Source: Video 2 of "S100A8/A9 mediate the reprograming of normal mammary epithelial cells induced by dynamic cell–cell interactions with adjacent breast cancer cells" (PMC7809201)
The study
The authors grow non-tumorigenic human mammary epithelial cells (MCF10A) together with human breast cancer cells in the same dish, film them, and then test the behaviour, gene expression and signalling of the MCF10A cells.

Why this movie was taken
It is part of the basic description of the direct co-culture. MCF10A cells carry GFP (green) and MDA-MB-231 breast cancer cells carry RFP (red), so colour reports which line a cell, or material from it, came from. Neither colour is a sensor of activity. A grey image, apparently transmitted light, lies underneath; some cells show little or no fluorescence, and the paper does not identify these. There is a single panel, from live confocal microscopy. The cells were seeded in chamber slides and cultured for 24 h before filming. The methods give one image every 10 min for 16 h at a fixed position; the printed clock (h:min:s) runs from 00:00:00 to 15:56:02. Scale bar 25 µm.

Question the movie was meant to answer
How do the red and green cells move and change shape over time, and what, if anything, happens between them when they share a dish?

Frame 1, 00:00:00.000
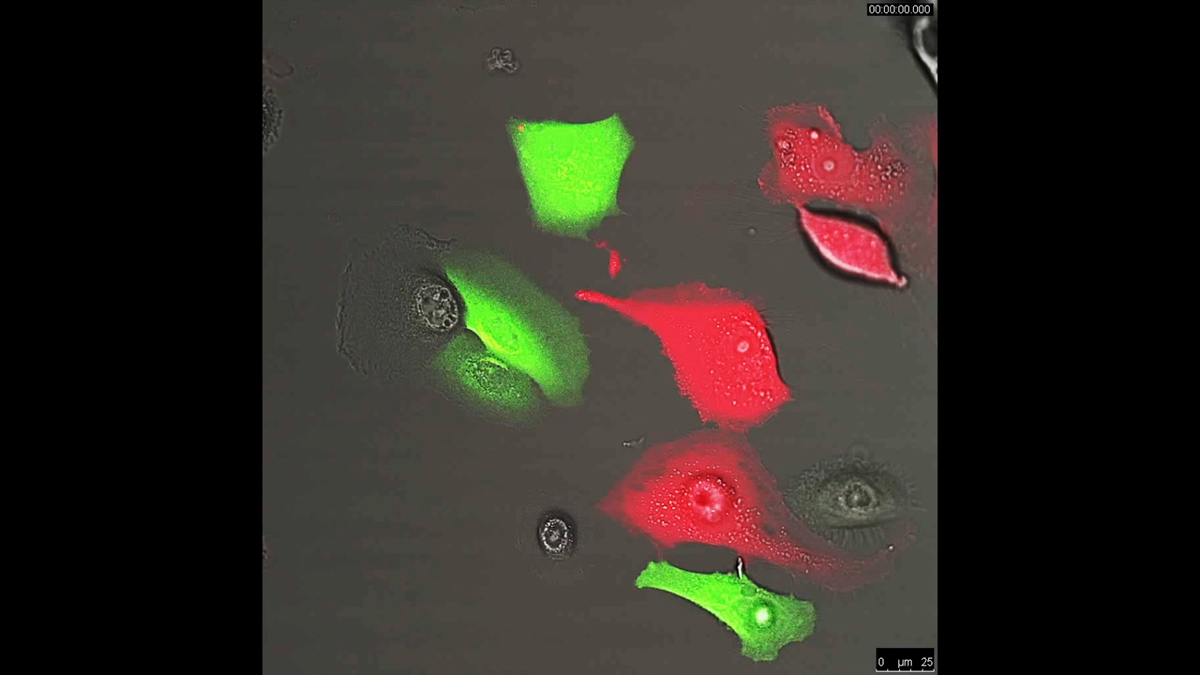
The dish pairs two cell types that adhere and crawl in different ways, and it asks what passes between them. MCF10A cells, carrying GFP, are mammary epithelial cells that normally spread, form cadherin-based junctions and gather into islands. MDA-MB-231 cells, carrying RFP, are mesenchymal-like carcinoma cells that make little E-cadherin and tend to migrate singly. Both crawl by actin-driven protrusion, adhesion to the substrate and myosin-driven retraction, and both can shed vesicles or membrane fragments that neighbours may take up. Because the fluorescent proteins mark origin, RFP inside a GFP cell would suggest transfer, though overlap alone would not prove uptake.

After 24 h together the cells are attached but sparse, so most still have free edges. Two MCF10A cells lie against each other and a broad unlabelled cell of unknown identity; another spreads alone as a polygon, and a fourth lies at the lower side of the field. The two lines already meet: the lower cancer cell, flat and granular, lies just above that lower MCF10A cell and spreads against a dimly GFP-bearing cell, probably a low-expressing MCF10A cell. Another cancer cell is a compact, refractile spindle, probably less firmly spread. The central one extends a tapered process toward the MCF10A pair, and fine fibres along its opposite side suggest earlier retraction. An RFP-bearing fragment lies between its tip and the polygonal MCF10A cell, probably shed by a cancer cell. A tiny RFP-like spot at that MCF10A cell's corner may be earlier-acquired material, but one frame cannot show whether it is inside.

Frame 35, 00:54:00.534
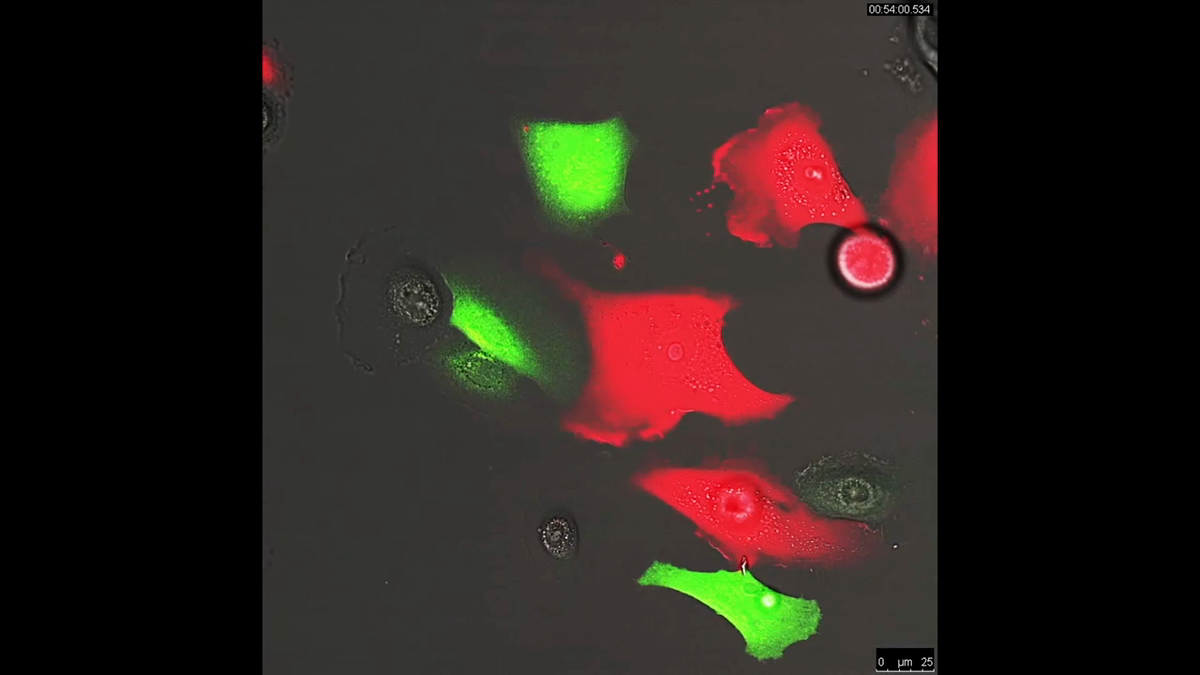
The central cancer cell crawls to the MCF10A pair, which supports reading its opposite side as the rear. It swaps its tapered process for a broad lamella, probably by Arp2/3-driven actin branching, and reaches the pair's edge by about 26 min. The broad front then stalls while the nucleus keeps moving up behind it, and the cell spreads sideways along the border. Protrusion is not blocked everywhere, though: from 0:30 one corner sends out a slender process that lengthens by roughly 20 µm past the brighter MCF10A cell's thin margin. Contact may therefore inhibit protrusion only locally, and one encounter cannot establish contact inhibition.

The lower cancer cell keeps its contact with the dimly GFP-bearing cell, and their border sharpens into a smooth line, so contact between the lines need not end in separation.

The spindle-shaped cancer cell draws in both ends and becomes a sphere. This fits mitotic rounding, but adhesion loss without division is possible. Its neighbour extends a ruffled lamella toward RFP puncta lying where fine fibres ran earlier, probably residues of a previous migration track.

The MCF10A cells barely move; their thin margins dim, possibly from a focus or display change. The shed fragment compacts into a bead but remains outside them, so no transfer is seen yet.

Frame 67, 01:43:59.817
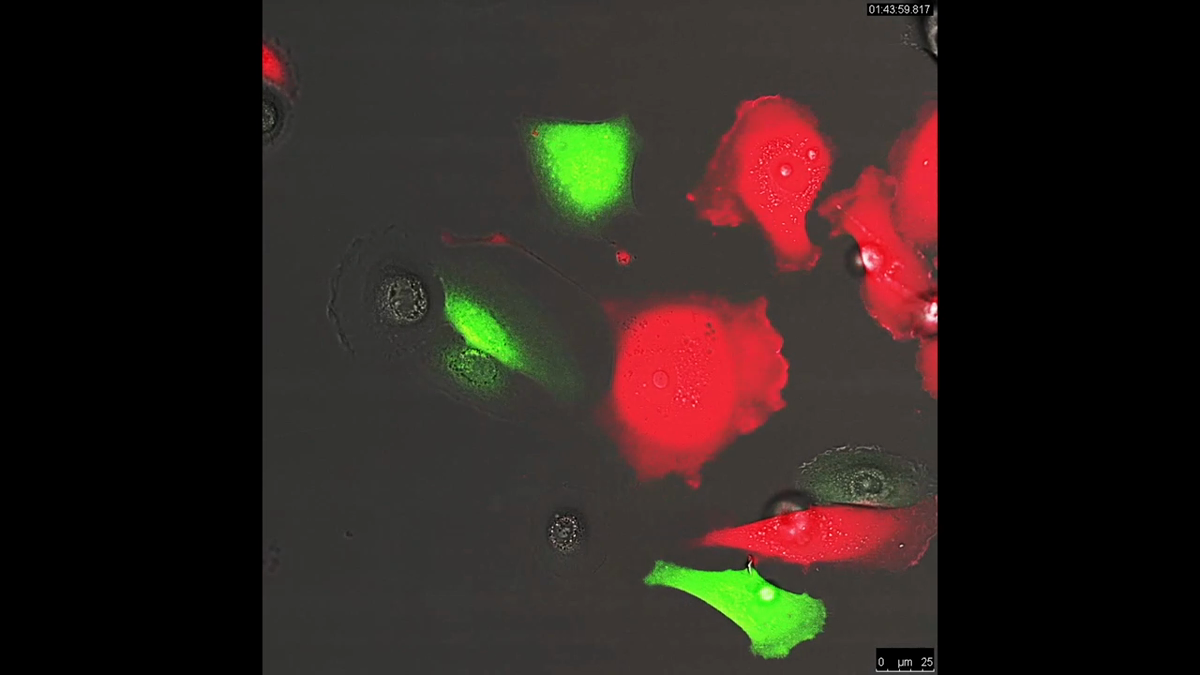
The central cancer cell reverses polarity, strengthening the case for contact inhibition of locomotion. Its tail shortens to a spike by about 1:18, then the former rear ruffles and opens into a broad lamella by 1:36, while the side facing the MCF10A pair becomes smooth. Rac-driven actin assembly has probably moved away from the contact. The nucleus has not followed, and a brief approach to the lower cancer cell, which then withdraws its tip, is another possible trigger.

The slender process that the cell had sent along the pair's edge is left behind: its base thins to a fibre from about 1:12, while the far end remains as an RFP-bearing remnant. In other cells, fibres left by migration carry vesicles called migrasomes that neighbours can take up or that rupture (PMC9023195). Here cancer-cell material lies beside potential recipients, but deposition, not uptake, is what the movie shows.

The rounded cancer cell blebs and elongates from 1:18, and by 1:24 two RFP bodies lie in its place, joined by a narrow neck: one is already flat, the other compact until it spreads at about 1:40. Division is now likelier than simple detachment, although debris and overlapping neighbours obscure the furrow.

The lower cancer cell keeps its smooth border with the dimly GFP-bearing cell. The polygonal MCF10A cell barely changes, and the shed bead stays outside it.

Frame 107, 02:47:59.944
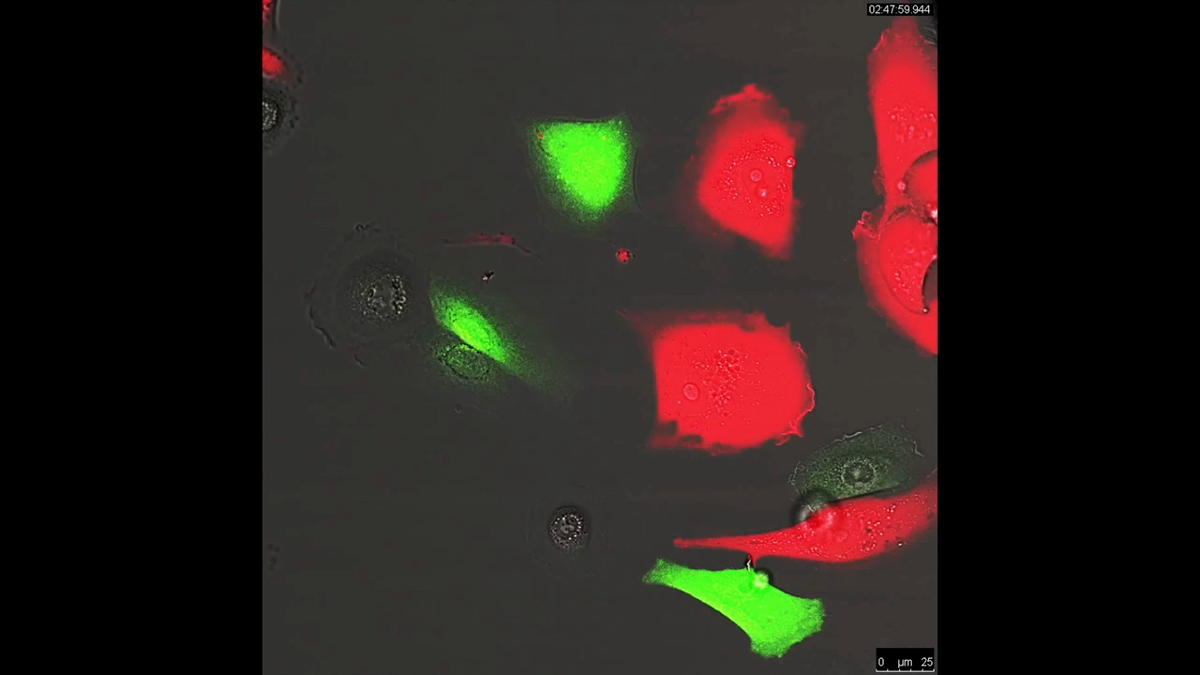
The central cancer cell completes its repolarisation and migrates. By 1:56 to 2:06 its new lamella narrows to a ruffled point, then broadens again, and the nucleus now follows, travelling roughly 15 µm away from the MCF10A pair over the hour. Its old front becomes a concave, jagged rear, as expected when myosin tension peels adhesions off the substrate. This sustained departure strengthens contact inhibition of locomotion, still from one encounter.

The fibre behind it is lost over most of its length, leaving the RFP-bearing remnant beside the pair apparently detached from its parent; uptake is not evident.

The refractile cancer cell spreads into a thin, two-ended cell within 12 min, then crawls off past its neighbours. Such rapid re-adhesion fits mitotic exit, though a second daughter cannot be traced confidently.

The lower cancer cell extends its tip early; the tip then holds while the body shifts away, stretching a slender process.

The unlabelled cell advances behind its ruffled margin and the adjoining pair drifts slightly the same way, perhaps mechanically coupled. The polygonal MCF10A cell stays put.

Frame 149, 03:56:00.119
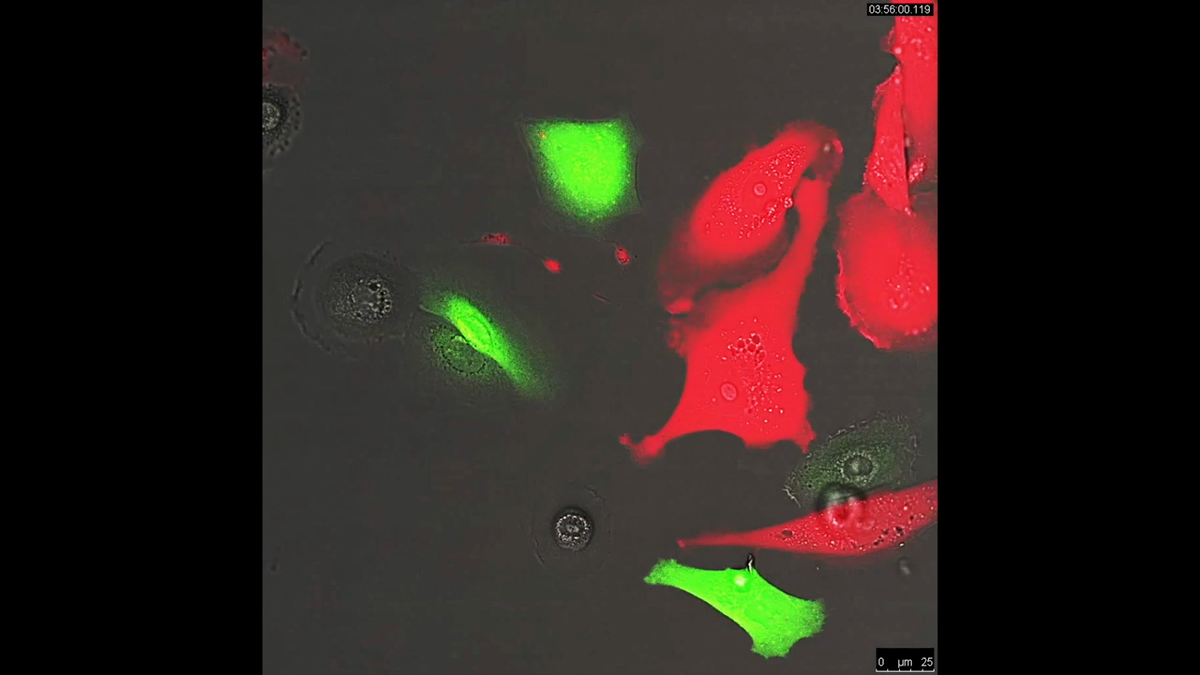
The central cancer cell changes direction again and now meets another cancer cell head on. From about 3:10 to 3:34 its ruffling front moves to the side facing that cell and narrows into a finger-like process, while the neighbour also ruffles outward, starting before they touch. When the two fronts meet, at about 3:38 to 3:44, the finger is lost and the edge becomes blunt, then folds into ruffles at 3:46. A new process grows from the same corner by 3:50, and by 3:56 it has slid along the neighbour's flank. Contact between cancer cells thus seems to halt protrusion only briefly and locally, after which the cells slide past each other, though an oblique approach could also explain the sliding. Myosin tension between anchored corners probably bows the rear into a concave arc.

Part of the earlier trail persisted: a line of RFP puncta appears by 3:34, leaving a compact remnant and a separate bead. Retraction-fibre membrane probably pearls and breaks, making uptake-sized pieces. All remain outside MCF10A cells, although the RFP-like spot in the polygonal cell persists.

The MCF10A cells hardly migrate. The unlabelled cell edges away without the pair following clearly, weakening the coupling idea.

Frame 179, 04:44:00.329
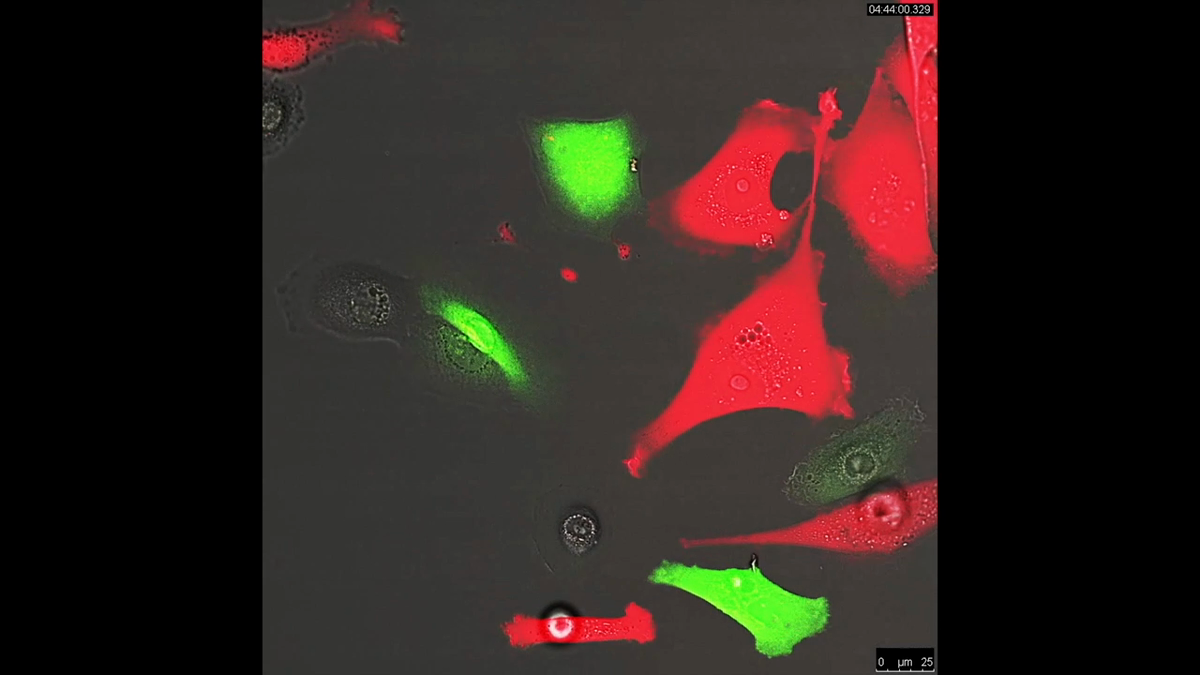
A second cancer cell meets an MCF10A cell and withdraws. After 4:04 the neighbour that the central cell had touched shifts its ruffling from its upper end to the side facing the polygonal MCF10A cell. Its ruffled tip reaches that cell's thin margin at about 4:28 and passes under its corner at 4:32; by 4:36 the tip has pulled back and by 4:44 only a faint lamella remains. Such prompt retraction fits contact inhibition of locomotion toward MCF10A, although ruffles here often collapse untouched. The MCF10A cell does not visibly respond.

The cancer cells also redirect protrusion after touching one another. The contacted neighbour's flank becomes smooth and concave, as expected if Rac-driven actin assembly moves away from the contact. The central cell opens a ruffle on another flank by 4:12 while its process thins to a stalk. The tip still ruffles and holds, probably through adhesions, so the response is incomplete. A third cancer cell reaches this stalk around 4:28, and by 4:36 its facing edge is smoother.

Another, smaller cancer cell crawls in from about 4:04 and stretches between two ruffling ends, carrying a refractile body of unknown nature.

The other MCF10A cells stay put. The RFP-bearing remnants compact and shift slightly but remain outside them, so uptake is still not seen.

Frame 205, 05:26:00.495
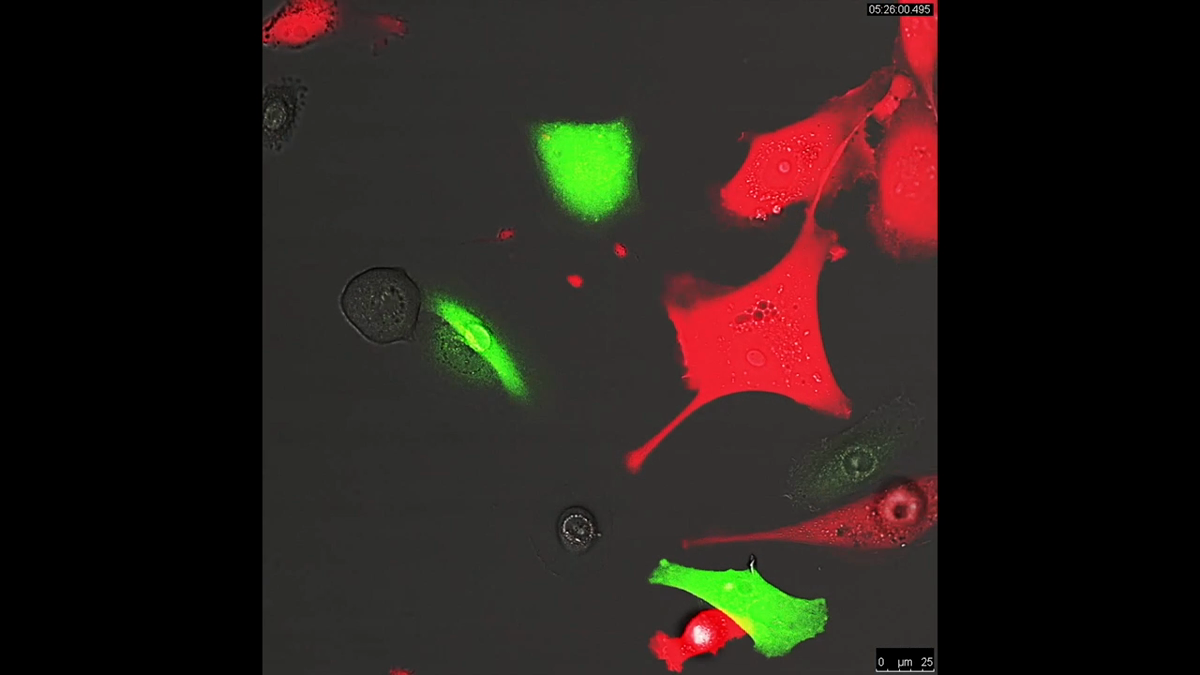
A cancer cell makes a new contact with an MCF10A cell. The small RFP cell carrying the refractile body first widens its front toward the lower MCF10A cell while its rear thins. Between 5:06 and 5:08 the rear lets go and the body springs forward, as expected when myosin tension overcomes adhesion. It touches between 5:14 and 5:18, and by 5:26 ruffles away from the contact while still attached, so contact inhibition is again plausible. The rim where the two signals coincide probably marks overlapping edges, not transfer.

The cancer cell that met the polygonal MCF10A cell stays withdrawn: its last lamella on that side is gone by about 5:04. It sends protrusions across the central cell's stalk instead, and meets the third cancer cell by about 5:08. Turning from the MCF10A cell toward other cancer cells fits stronger repulsion by MCF10A, but also chance. The central cell opens a lamella toward the MCF10A cells from about 5:18, broad by 5:26.

The unlabelled cell beside the pair withdraws its lamella from 4:50 and becomes a compact, smooth-edged disc, probably mitotic rounding, though detachment is possible. RFP-bearing remnants remain outside recipients.

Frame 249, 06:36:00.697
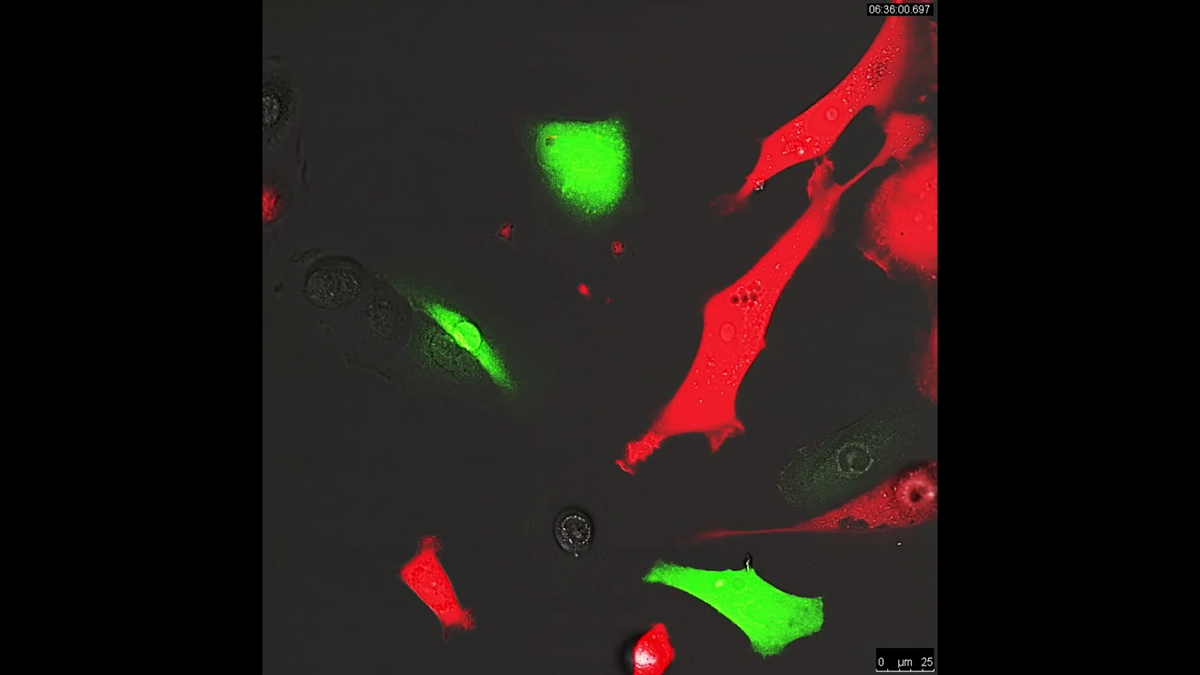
The rounded unlabelled cell divides, settling the earlier question in favour of mitosis over detachment. It furrows at 5:30, is two bodies by 5:32, and by 5:50 both have flattened side by side, each with its own nucleus. The daughters stay next to the MCF10A pair.

The central cancer cell changes fronts without touching an MCF10A cell. Its lamella on their side is gone by about 6:00. A ruffle then opens beside its lower process, which becomes a broad front, while the opposite corner lets go after 6:30, leaving a spindle still tethered above. Competing Rac-driven fronts have probably given way, for now, to one axis.

The small cancer cell with the refractile body leaves the lower MCF10A cell by 5:36, and the overlap rim vanishes with it, so no transfer is evident. It goes out of view and returns after 6:08 without renewed contact, so contact inhibition did not set a lasting direction. A second small cancer cell, without that body, enters farther to the side at 5:40 and crawls toward the MCF10A pair.

The polygonal MCF10A cell's RFP-like spot now adjoins a GFP-excluding pocket, possibly a vacuole holding ingested material, though unproven. The other remnants remain outside.

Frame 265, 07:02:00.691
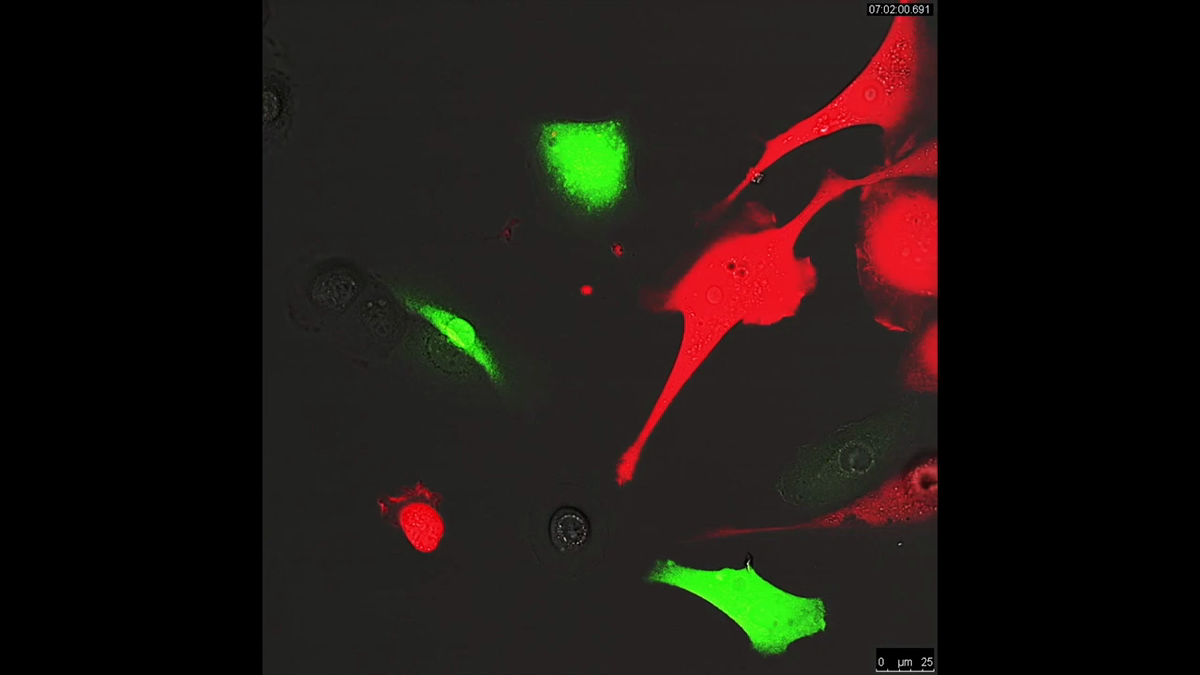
The central cancer cell abandons its lower front, so its single axis was short-lived. The lower ruffles shrink by 6:48, and by 6:54 that broad end has become a tapered process with a small ruffled tip. The nucleus moves about 16 µm back toward the other cancer cells, probably pulled by myosin contraction. Ruffles then open on both flanks beside the nucleus and widen into lamellae by 7:02, suggesting that Rac-driven actin assembly has restarted in two places.

Its upper ruffle reaches the upper neighbour at about 6:40 to 6:48 and is gone by 6:54, while the neighbour's body shifts away. Contact inhibition between cancer cells could explain this, but spontaneous front switching remains possible.

The second small cancer cell elongates toward the MCF10A pair, then releases its rear after 6:50 and shortens behind a ruffled fan facing the pair, without touching it.

The MCF10A cells stay put, and the free RFP-bearing remnants remain outside them.

